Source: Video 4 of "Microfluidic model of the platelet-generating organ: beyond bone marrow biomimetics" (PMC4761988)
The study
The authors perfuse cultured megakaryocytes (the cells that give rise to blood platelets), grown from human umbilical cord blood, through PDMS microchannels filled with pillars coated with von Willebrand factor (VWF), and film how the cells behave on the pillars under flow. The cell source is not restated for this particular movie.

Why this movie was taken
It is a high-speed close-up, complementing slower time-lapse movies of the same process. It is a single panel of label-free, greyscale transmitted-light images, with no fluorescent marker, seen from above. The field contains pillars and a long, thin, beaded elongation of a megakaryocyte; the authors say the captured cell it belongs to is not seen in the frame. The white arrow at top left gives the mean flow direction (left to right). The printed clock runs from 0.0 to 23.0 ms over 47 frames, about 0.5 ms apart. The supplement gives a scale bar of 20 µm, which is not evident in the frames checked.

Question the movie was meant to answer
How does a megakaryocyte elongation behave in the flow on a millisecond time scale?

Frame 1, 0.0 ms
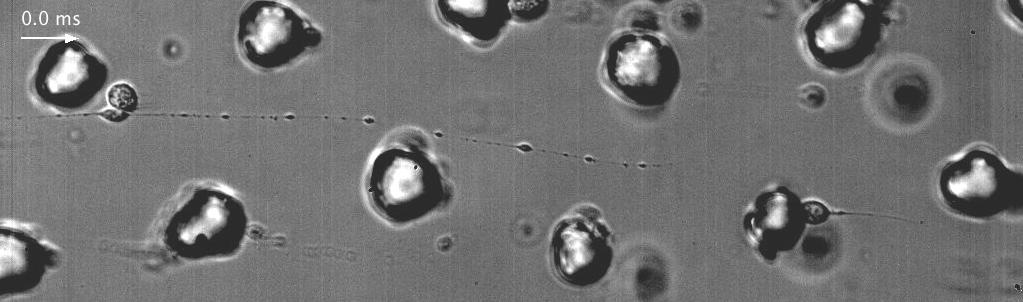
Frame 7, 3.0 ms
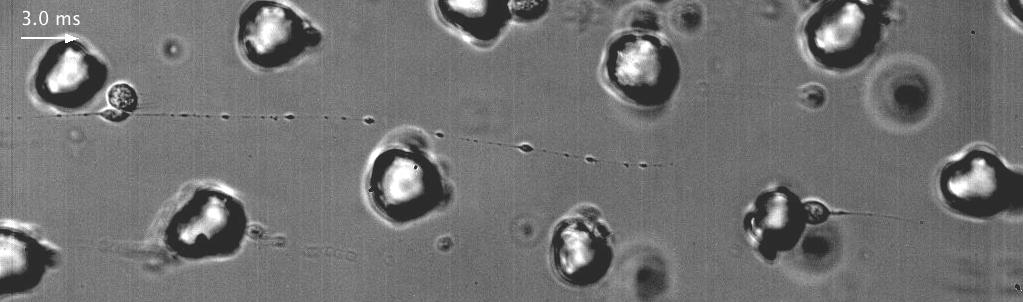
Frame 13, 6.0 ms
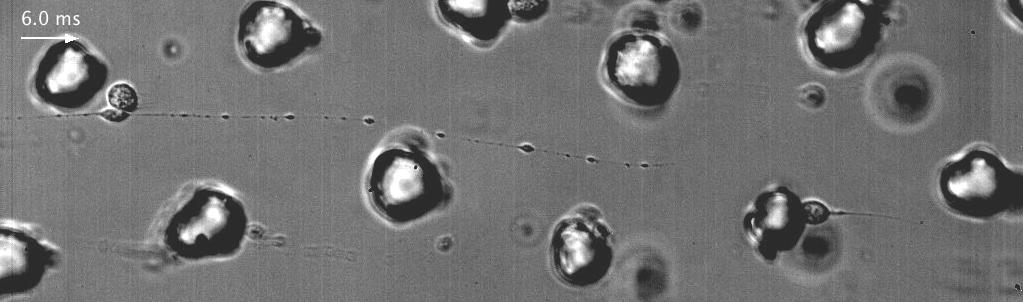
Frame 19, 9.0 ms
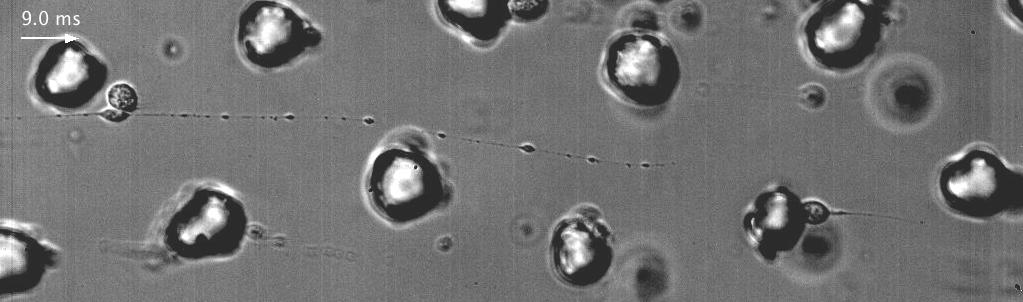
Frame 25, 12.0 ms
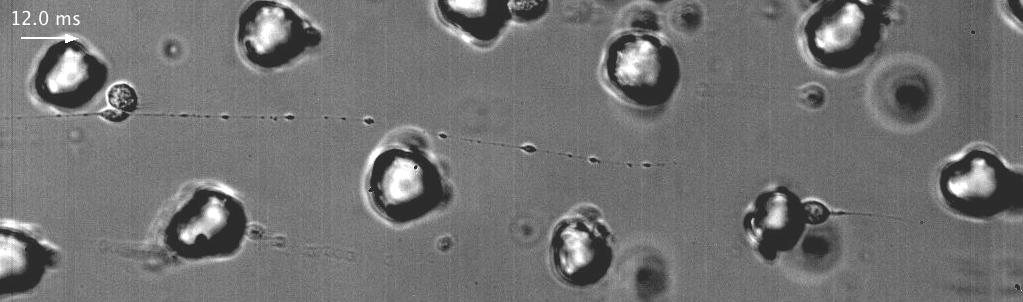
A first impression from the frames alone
One bridge creeps at a constant rate while the rest of the loaded thread holds its length. Seen: for about 13.5 ms the beads beyond the bend move downstream together by about half a percent of a pillar width per millisecond. The beads before the bend stay still and the distal spacing is kept, so the lengthening lies in one bridge. Known: proplatelets are membrane tubes containing microtubules and are drawn out under flow. Inference: bridges farther upstream should carry at least as much drag, so this one is probably mechanically different (thinner, or without continuous microtubules), or the pillar alters its load. A pre-marked weak bridge would set where the elongation divides.

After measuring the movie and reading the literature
One link stretches just before the thread snaps
In the one thread break filmed at high speed, the link that was about to break grew about 7% longer over the last 14 thousandths of a second, while the 11 other measured gaps between beads changed by about 2% or less.

Blood platelets form when long beaded threads from megakaryocytes are pulled apart by flow. This movie catches one thread breaking, and the question is what happens just before. Everything below rests on that one event; no other opened movie shows a rupture at this speed, and thickness, microtubules and depth could not be measured.

The observation holds. From frame 1 to the release in frame 30, 7 of 7 tracked beads beyond the pillar move downstream together at 0.36 px/ms, while 6 of 6 before it move no more along the flow than the pillars do. Of 12 gaps, one lengthens: it gains about 7% in 14 ms (5.3 /s). Ten are unchanged within error and the tip gap shortens by 2% as the tip turns. Subtracting post-rupture frames shows a small bead hidden in the pillar halo that travels with the downstream group. The stretch and the break are thereby confined to the same interval, x=369 to 420. One correction: the creep is not quite constant, rising from 0.32 to 0.43 px/ms.

Is the bridge mechanically different? On release, upstream beads spring back about 1.5-2.5 px within about a millisecond, and two gaps between them shorten by under 1%. So at least part of the load passed upstream, through bridges that were stiff. A second elongation in the field shows no comparable change, which argues against a pump surge, although upstream beads do drift sideways by 0.2-0.4 px. An in-plane bow would need about 12 px of sag; the few recoverable points lie within about 1 px of the chord. But the bridge crosses a cell on a VWF-coated pillar. Local adhesion that slips or peels, or a bow in depth, could pay out length or concentrate load. Nothing here shows that the bridge was "pre-marked", thinner or poor in microtubules.

At about 0.45 µm/px (inferred) the creep is roughly 160-180 µm/s; the paper's fastest elongation is 60 µm/min. At this pace a 70 px bridge forms in under a quarter of a second, so this is a late phase that time-lapse at 2 s spacing would miss. In the one Video 2 rupture measured, all seven gaps lengthen slowly over the last minute and the one that breaks is not the fastest. That speaks against a bridge marked by faster stretch a minute ahead.

The paper notes that ruptures follow a brief acceleration and fall between beads, but its figure of this event covers only the last moments. I found no per-bridge measurement there or in the searches. Localised yielding before failure is ordinary for loaded filaments; this is a modest new case. High-speed ruptures away from pillars would decide between a weak bridge and a pillar effect.

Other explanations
1. Slip or peel of a thread snagged on the VWF-coated pillar or on the cell attached to it, paying out hidden length (about 22%). For: the bridge crosses exactly that cell's halo, and the thread bends there. Against: the same interval breaks within a millisecond of the creep, and upstream recoil shows some load passed this point. Not excluded.
2. Straightening of a bow (about 10%). In plane this is disfavoured: a 5.2 px gain on 70 px needs about 12 px of sag, and the few recoverable thread points (x=420-428) lie within about 1 px of the chord throughout. The middle of the bridge is not recoverable, and a bow of about 5 µm in depth cannot be excluded.
3. Change in flow from the peristaltic pump stretching a soft bridge elastically (about 5%). For: upstream beads drift sideways by 0.2-0.4 px. Against: no comparable change in the second elongation, and no measurable stretch in upstream bridges.
4. Artefact from camera drift, time-code or tracking (under 2%). Fixed objects and upstream beads rule it out.
5. Distal chain tethered separately to the pillar cell, not continuous with the upstream thread (under 3%). The immediate upstream recoil argues against it.

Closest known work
Nearest opened: PMC4761988 (the source). Same thread and event; it reports whole-cell acceleration over about a minute before rupture, and breaks between beads. What is left as new: at millisecond scale, in 1 event, the lengthening is confined to the bridge that then breaks, at least 150 times faster than the paper's fastest elongation.
PMC10329040 (opened, keyword passages): platelet generation in lung vasculature and a microfluidic chamber; nothing in those passages on bridge strain.
Seen only as title and abstract opening: PMC3667798 (VWF and terminal platelet production), PMC6194603 (microtubule modification in proplatelets), PMC11706780 (pearled axons), PMC7018976 (beaded membrane nanotubes), PMC11617631 (fission of double-membrane tubes under tension), PMC6506508 (fluid-thread thinning). None, as far as the openings show, measures a proplatelet bridge before rupture.
Localised necking before a loaded filament fails is general knowledge. The search covers only the open part of PubMed Central, by title and abstract.

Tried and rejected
- Bridge thickness by integrated darkness: unreliable, because halo and beads contaminate the samples. No claim of a thinner bridge is made.
- Shrinkage of flanking beads 369 and 438 as a source of membrane: no trend beyond error. Beads 525 (-0.5±0.2 %/ms) and 589 (+0.9±0.2 %/ms) did change in darkness; not explained.
- Breaking gap as the fastest-stretching gap in Video 2: came out against.
- Dark blob at x=388 as thread material: rejected, since it stays after rupture.
- Template match of bead 369 late after rupture lost the bead and was redone with a following search.
- Automatic arrow detection in Video 2 was unspecific; the rupture was read by eye.
- Fragment speed from thresholding was too noisy to quote.

